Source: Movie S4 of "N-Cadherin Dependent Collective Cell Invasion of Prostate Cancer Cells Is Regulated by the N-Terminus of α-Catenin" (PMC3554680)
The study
The authors grow human prostate cancer cell lines, mainly PC3 (from a bone metastasis), inside soft 3D Matrigel, film them by time-lapse, and test how cadherin cell-cell adhesion proteins and α-catenin relate to cell shape and movement.

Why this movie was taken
Parental PC3 cells are mixed in their cadherin expression, so the authors isolated subclones. This movie shows PC3e, a subclone chosen because it has more E-cadherin than the parental cells; a companion movie shows PC3n, chosen for high N-cadherin. Cells were embedded in growth factor-reduced Matrigel and observed after two to three days of culture, at 37°C. Single panel, greyscale transmitted light with a relief (DIC-like) appearance; the exact contrast method is not stated. No fluorescent marker is shown. The printed clock (hour:min) runs from 00:00 to 07:00; 43 frames, 10 min apart. Scale bar 20 µm.

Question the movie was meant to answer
What shape do PC3e cells take in 3D Matrigel, and how much, if at all, do they move over several hours?

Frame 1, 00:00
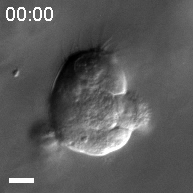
PC3e cells here have formed a compact multicellular aggregate, roughly 60 by 85 µm, after two to three days in Matrigel, a soft laminin- and collagen IV-rich gel. In epithelial cells generally, E-cadherin on neighbouring membranes binds across the contact, and β- and α-catenin couple it to actin (PMC9402232), so contacts can spread and bear tension while integrins grip the surrounding matrix. In PC-3 cells that link may be weak: one study could not detect α-catenin protein in the parental line (PMC3864842), and nothing here shows whether PC3e has it. A cell that migrates must protrude, pull on the gel and either loosen its contacts or move with its neighbours. The movie asks which of these tendencies prevails in a subclone selected for high E-cadherin.

At the start the cells are packed tightly, sharing smooth, rounded outer margins, with few resolvable boundaries; a sharp edge at a notch on one flank and a seam beneath it probably mark cell-cell contacts. The granular interior is cytoplasm and organelles of overlapping cells, so I cannot count them, and no lumen is evident. Fine, straight, filopodium-like processes reach into the gel from one end, the longest about 15 µm, and two blurred lobes on opposite flanks are probably cells or protrusions lying outside the focal plane. The cluster is therefore cohesive but not inert at its surface. Whether it moves, or cells rearrange within it, one frame cannot tell.

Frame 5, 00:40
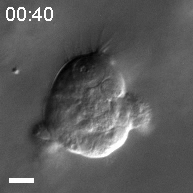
The aggregate holds together and makes no real step over these 40 minutes, while its cells shift and change shape within it. The margin above the smaller flank lobe bulges outward by about 4 µm. The filopodia-bearing end draws in by about 3 µm, and the opposite end and the notch move about 2 µm in that same direction, so the body settles slightly away from its filopodia, while a particle in the gel shifts about 2 µm the other way. This looks like cortical tension and adhesion being redistributed among joined cells, with perhaps a small slackening of hold at that end.

At the notch, the sharp contact edge persists for half an hour, then shortens and blurs by 00:40. Beside it a round outline about 14 µm wide appears, probably a nucleus, and the spots inside a similar outline near the filopodia-bearing end may be nucleoli. Cells may be turning or sliding past one another, but a small focus change could also reveal these structures, so I would not call the contact lost. The smaller lobe sharpens into a rounded, attached body, probably a cell or a protrusion. Filopodium-like processes still probe the gel, with no broad leading protrusion or cell departure.

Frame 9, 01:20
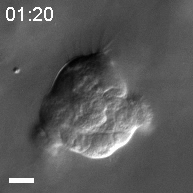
Cells keep rearranging inside the cluster, but the cluster itself does not travel. The flank above the smaller lobe pushes out another 4 µm or so, leaving a shallow dent above the bulge. The far ends barely shift relative to a particle in the gel. A cell there is probably spreading or being displaced by its neighbours.

The edge running inward from the notch is sharp again at 00:50, so its fading at 00:40 was probably a focus effect and not loss of contact. By 01:20 a curved edge and a straight seam below it stand out, probably cell-cell boundaries. Neighbours seem to slide or reshape without separating, as expected if cadherin junctions are remodelled while remaining attached, though this movie cannot show the junction proteins. The round outline by the notch flattens into an arch, making its identity as a nucleus less certain. The larger lobe now joins the body more broadly as the groove beneath it shallows. Filopodium-like processes persist at the same end without the body advancing behind them.

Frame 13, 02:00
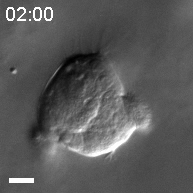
The cells keep remodelling as a joined group, and the aggregate becomes smoother and rounder without migrating. The flank above the smaller lobe fills its dent, advancing about 4 µm, while the opposite end and larger lobe move little. The nearby gel particle shifts about 2–3 µm outward, in the same direction, so the cells may be pushing the soft matrix; particle drift is an alternative.

Inside, the curved boundary straightens steadily into a long diagonal edge, and the straight seam fades after 01:30. Probably neighbours are sliding or tightening this contact under actomyosin tension, although a shift in focal depth could also hide the seam. A fine boundary now separates the larger lobe from the body, suggesting an apposed cell and not, as its broad join implied earlier, a merging protrusion.

A forked process about 7 µm long becomes clear at the end opposite the original filopodia as the margin there draws in slightly. It could be a new protrusion or a retraction fibre.

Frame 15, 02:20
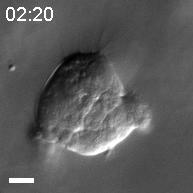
The cells are exchanging territory inside a cluster that stays in place. The long diagonal boundary moves about 5–7 µm along its middle toward the bulging flank, mostly in the first ten minutes, while its lower end stays almost fixed. That pivot suggests a contact pulled or pushed unevenly by the cells on either side, probably by their actomyosin cortices; how firmly the junctions are tied to that actin cannot be seen. By 02:20 this edge continues to the outer margin.

A second edge sharpens from the notch inward, roughly parallel to the first, so the two now enclose what looks like one elongated cell. As it sharpens, the fine boundary I placed between the larger lobe and the body fades, so that lobe's cell may extend into the body, though focal depth could account for this.

The bulging flank advances only 1–2 µm. The gel particle moves another 2–3 µm, largely along the flank, which weakens the idea that the bulge pushes it. The forked process persists but looks blunter. The longest filopodium-like processes still reach about 15 µm, much as they did at the start, without the body following.

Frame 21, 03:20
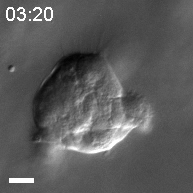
The cells continue to rearrange their contacts inside a cluster that stays put. The long diagonal boundary breaks up from about 02:40. Its upper part loses definition, while its lower part persists as a broad ridge. From 02:50 another seam sharpens across the body to the base of the larger lobe, setting off what is probably a cell capping the end opposite the filopodia. The edge at the notch also extends inward, to roughly 8–10 µm. Neighbours are probably sliding over one another and remodelling junctions, although overlapping cells passing through the focal plane could contribute. The elongated cell I inferred at 02:20 can no longer be traced, so its two edges may have belonged to different overlapping cells.

The bulging flank advances 2–3 µm while the margin above it flattens and the capped end draws in by about 1 µm. The gel particle barely moves, further weakening the pushing idea. From 02:30 a thin, straight process runs from the narrow tip of the cap to the smaller lobe, about 25 µm long by 03:20; it could be a retraction fibre under tension or a long filopodium. The original filopodium-like processes persist, including the longest, while the forked one dims and returns and is faint by 03:20. No cell leaves.

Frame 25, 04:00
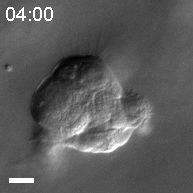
The cluster still does not travel, but individual cells now stand out at its edge. A cleft forms in the flank above the bulge, faint by 03:50 and clear at 04:00, where the margin had been flat. It separates a rounded cell or group at the filopodia-bearing end from the bulging flank. The bulge advances about 2 µm while that end draws in by a similar amount. Probably a contact is tightening there, or cells on either side are rounding under cortical tension, without separating.

At the opposite end, the seam bounding the capping cell extends across almost the full width by 04:00, supporting one lens-shaped cell joined broadly to its neighbours. Its margin beside the larger lobe swells outward by 3–5 µm, the largest change of outline in this interval. The central curved edge fades and another appears nearer the notch by 03:50, so neighbours may be shifting, or different depths coming into focus.

The gel particle moves 2 µm outward, mostly in the last ten minutes, out of step with the bulge. Filopodium-like processes persist without the body following, and the thin straight process past the smaller lobe is still present.

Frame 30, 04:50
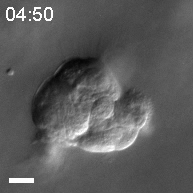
The cells keep rearranging within the stationary cluster, and several now look rounder. The cap cell shifts along the end opposite the filopodia: its margin beside the larger lobe bulges 4–5 µm, while its narrow tip near the smaller lobe shortens and blunts. Cortical tension that rounds the cell, or pressure from neighbours, could do this. The part of its seam nearest the lobe fades, so I am less sure the cap is a single cell bounded by one continuous contact.

The short edge at the notch disappears by 04:10. From 04:20 a step sharpens below the notch, which draws in about 4 µm by 04:50, beside a round outline about 17 µm wide. This is probably a cell rounding or rising into focus, with the larger lobe apposed to it.

The flank cleft becomes shallower, so it did not lead to separation. The gel particle shifts about 3 µm, mostly in the last ten minutes, without matching cell advance. Filopodium-like processes persist, though fainter by 04:50.

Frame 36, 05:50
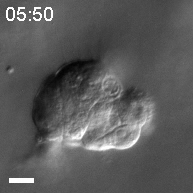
The cells keep turning and sliding past one another in a cluster that stays in place, and their arrangement becomes easier to read. Beside the notch a round body about 12–15 µm wide, faint at 05:00, is distinct by 05:10 and persists. Its double outline and dark inner spots suggest a nucleus with nucleoli, closely wrapped by its cell's edge; a vacuole or engulfed cell is less likely. It emerges so quickly that the cell probably rolled into focus. At the same time a curved cell edge appears at the filopodia-bearing end, with a round, probably nuclear, outline near it by 05:30, and the flank just below the cleft swells outward by about 4 µm between 04:50 and 05:10. The cleft therefore deepens again, so cells meeting there seem to be shifting together. The step below the notch meanwhile disappears.

From 05:20 a curved edge extends beneath the round body, joining the lower ridge by 05:50, probably as a contact between two groups of cells, and part of a fine straight boundary shows behind the bulging flank. The cap cell's seam sharpens again and a round, probably nuclear, outline appears inside, restoring my confidence that it is one cell. Its broad end moves only about 1 µm while its tip withdraws and rounds, as expected from cortical tension under a retained contact.

The rest of the bulging flank no longer advances. Few filopodium-like processes remain visible. Beside the smaller lobe a blurred, tapering shape begins to reach into the gel, probably an out-of-plane protrusion or cell. No cell in focus leaves.

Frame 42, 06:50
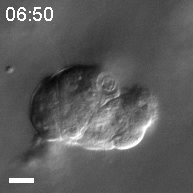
The cells keep reshaping around retained contacts, so the cluster changes proportions without migrating. The filopodia-bearing end draws in about 4 µm, while the bulging flank and larger lobe extend 2–3 µm in opposite directions. The gel particle barely moves, so this is probably internal redistribution and not travel.

The contact beneath the round body becomes one nearly straight edge from the notch to the lower ridge by 06:30, as expected if tension is tightening it. The fine, straight boundary first seen at 05:20 now runs from the flank cleft to the lower margin, probably marking the bulging flank as a separate cell or cells.

The round body shifts about 3 µm and its outer rim separates more clearly from the inner ring, favouring a small rounded cell around a nucleus, though a vacuole or cell-in-cell arrangement is possible. The cap cell's seam shrinks to a short stretch beside a deepened marginal cleft, so its tip has probably withdrawn further; its nuclear outline fades by 06:20, so a shift in depth may contribute.

Beside the smaller lobe the blurred, tapering extension becomes much more distinct and reaches about 20 µm into the gel. A cell there is probably protruding or moving outward, though it could be entering the focal depth. No cell in focus detaches.

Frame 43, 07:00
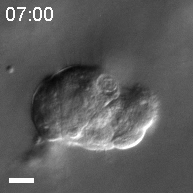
The cells end the seven hours as they began, joined in one compact cluster that reshapes internally without migrating. In these last ten minutes the bulging flank draws in by about 1 µm and the gel particle hardly moves. The long contact below the round body persists near the notch and as the lower ridge, but its middle blurs, and the fine boundary behind the bulging flank dims but can still be traced. Such rapid dimming suggests a shift in depth more than junction loss.

The cap cell's seam lengthens again from the marginal cleft toward the larger lobe and meets another curved edge, probably where three cells join. Its tip therefore stays attached, and part of the earlier shortening was probably focal. The round body's rim sits closer to its inner ring, leaving its identity open. The blurred extension beside the smaller lobe is still there, still joined to the cluster.

Retained cadherin contacts with active cortical tension could explain rearrangement without dispersal. This one unperturbed cluster cannot show that E-cadherin is the cause.

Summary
PC3e cells stay joined in one compact cluster for seven hours while reshaping and shifting against each other. In other epithelia, cadherins and catenins link neighbours to actin (PMC9402232), so contacts can slide or tighten without opening. Something similar may happen here, but no protein is visible, and α-catenin was undetectable in parental PC-3 cells in one study (PMC3864842), so the link to actin is uncertain. From 00:00 to 03:20 one flank bulges roughly 13 µm, and a long diagonal contact straightens by 02:00, pivots by 02:20 and then breaks up. Filopodium-like processes, the longest about 15 µm, probe the gel from the start without the body following and fade from 04:50. From 03:20 to 05:50 a cap cell swells and rounds, and at 05:10 a round body appears beside the notch. By 07:00 the filopodia-bearing end has drawn in about 12 µm and the larger lobe has extended about 7 µm, so the cluster has changed proportions. Contacts repeatedly fade and return, so some apparent remodelling is focal change. I see no cell detach.

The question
These PC3e cells form a rounded, tightly joined cluster with smooth, later lobed margins; no cell in focus is spindle-shaped. In the companion PC3n movie, by contrast, the cells are elongated and lie in strands. The PC3e cells rearrange but hardly travel: between 00:00 and 07:00 the middle of the outline shifts 4–5 µm, similar to the gel particle's displacement, so I cannot call it migration. Frames 00:00, 03:20 and 07:00 show the retained cohesion; 02:00 and 05:50 show the internal reshaping. The movie answers clearly for this cluster over seven hours, but only partly for PC3e generally, because it shows one cluster, one focal plane and no isolated cells. It cannot show that E-cadherin causes this behaviour.

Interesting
1. With its larger lobe included, the cluster goes from about 85 by 85 µm to about 105 by 70 µm as the filopodia-bearing end retracts and both flanks extend. Mammary acini can rotate as they develop (cited in PMC4686989), but the notch and both lobes keep their places here and the internal texture shows no net turning in the plane of view. Redistributed tension is therefore likelier than in-plane rotation; rolling out of the plane is still possible and would fit nuclei and edges coming into focus around 05:10. Tracking labelled nuclei in z-stacks, with and without myosin inhibition, would separate these.

2. The round body at 05:10–07:00 has two nested outlines, the outer about 17 µm wide. It could be a rounded cell with its nucleus, a vacuole or a cell inside another. Confidence is low. Cell-in-cell formation was impaired in tumour cells lacking α-catenin (PMC4648412), so that option depends on what PC3e expresses. Membrane, nuclear and lysosomal dyes in confocal stacks would decide.

3. Near the smaller lobe, a blurred, tapering extension begins to reach into the gel at about 05:00 and is about 20 µm long and much more distinct by 07:00. It could be a protrusion or an out-of-plane cell moving outward, which would qualify the picture of cohesion. Confidence is low; longer volumetric imaging with labelled actin would test it.

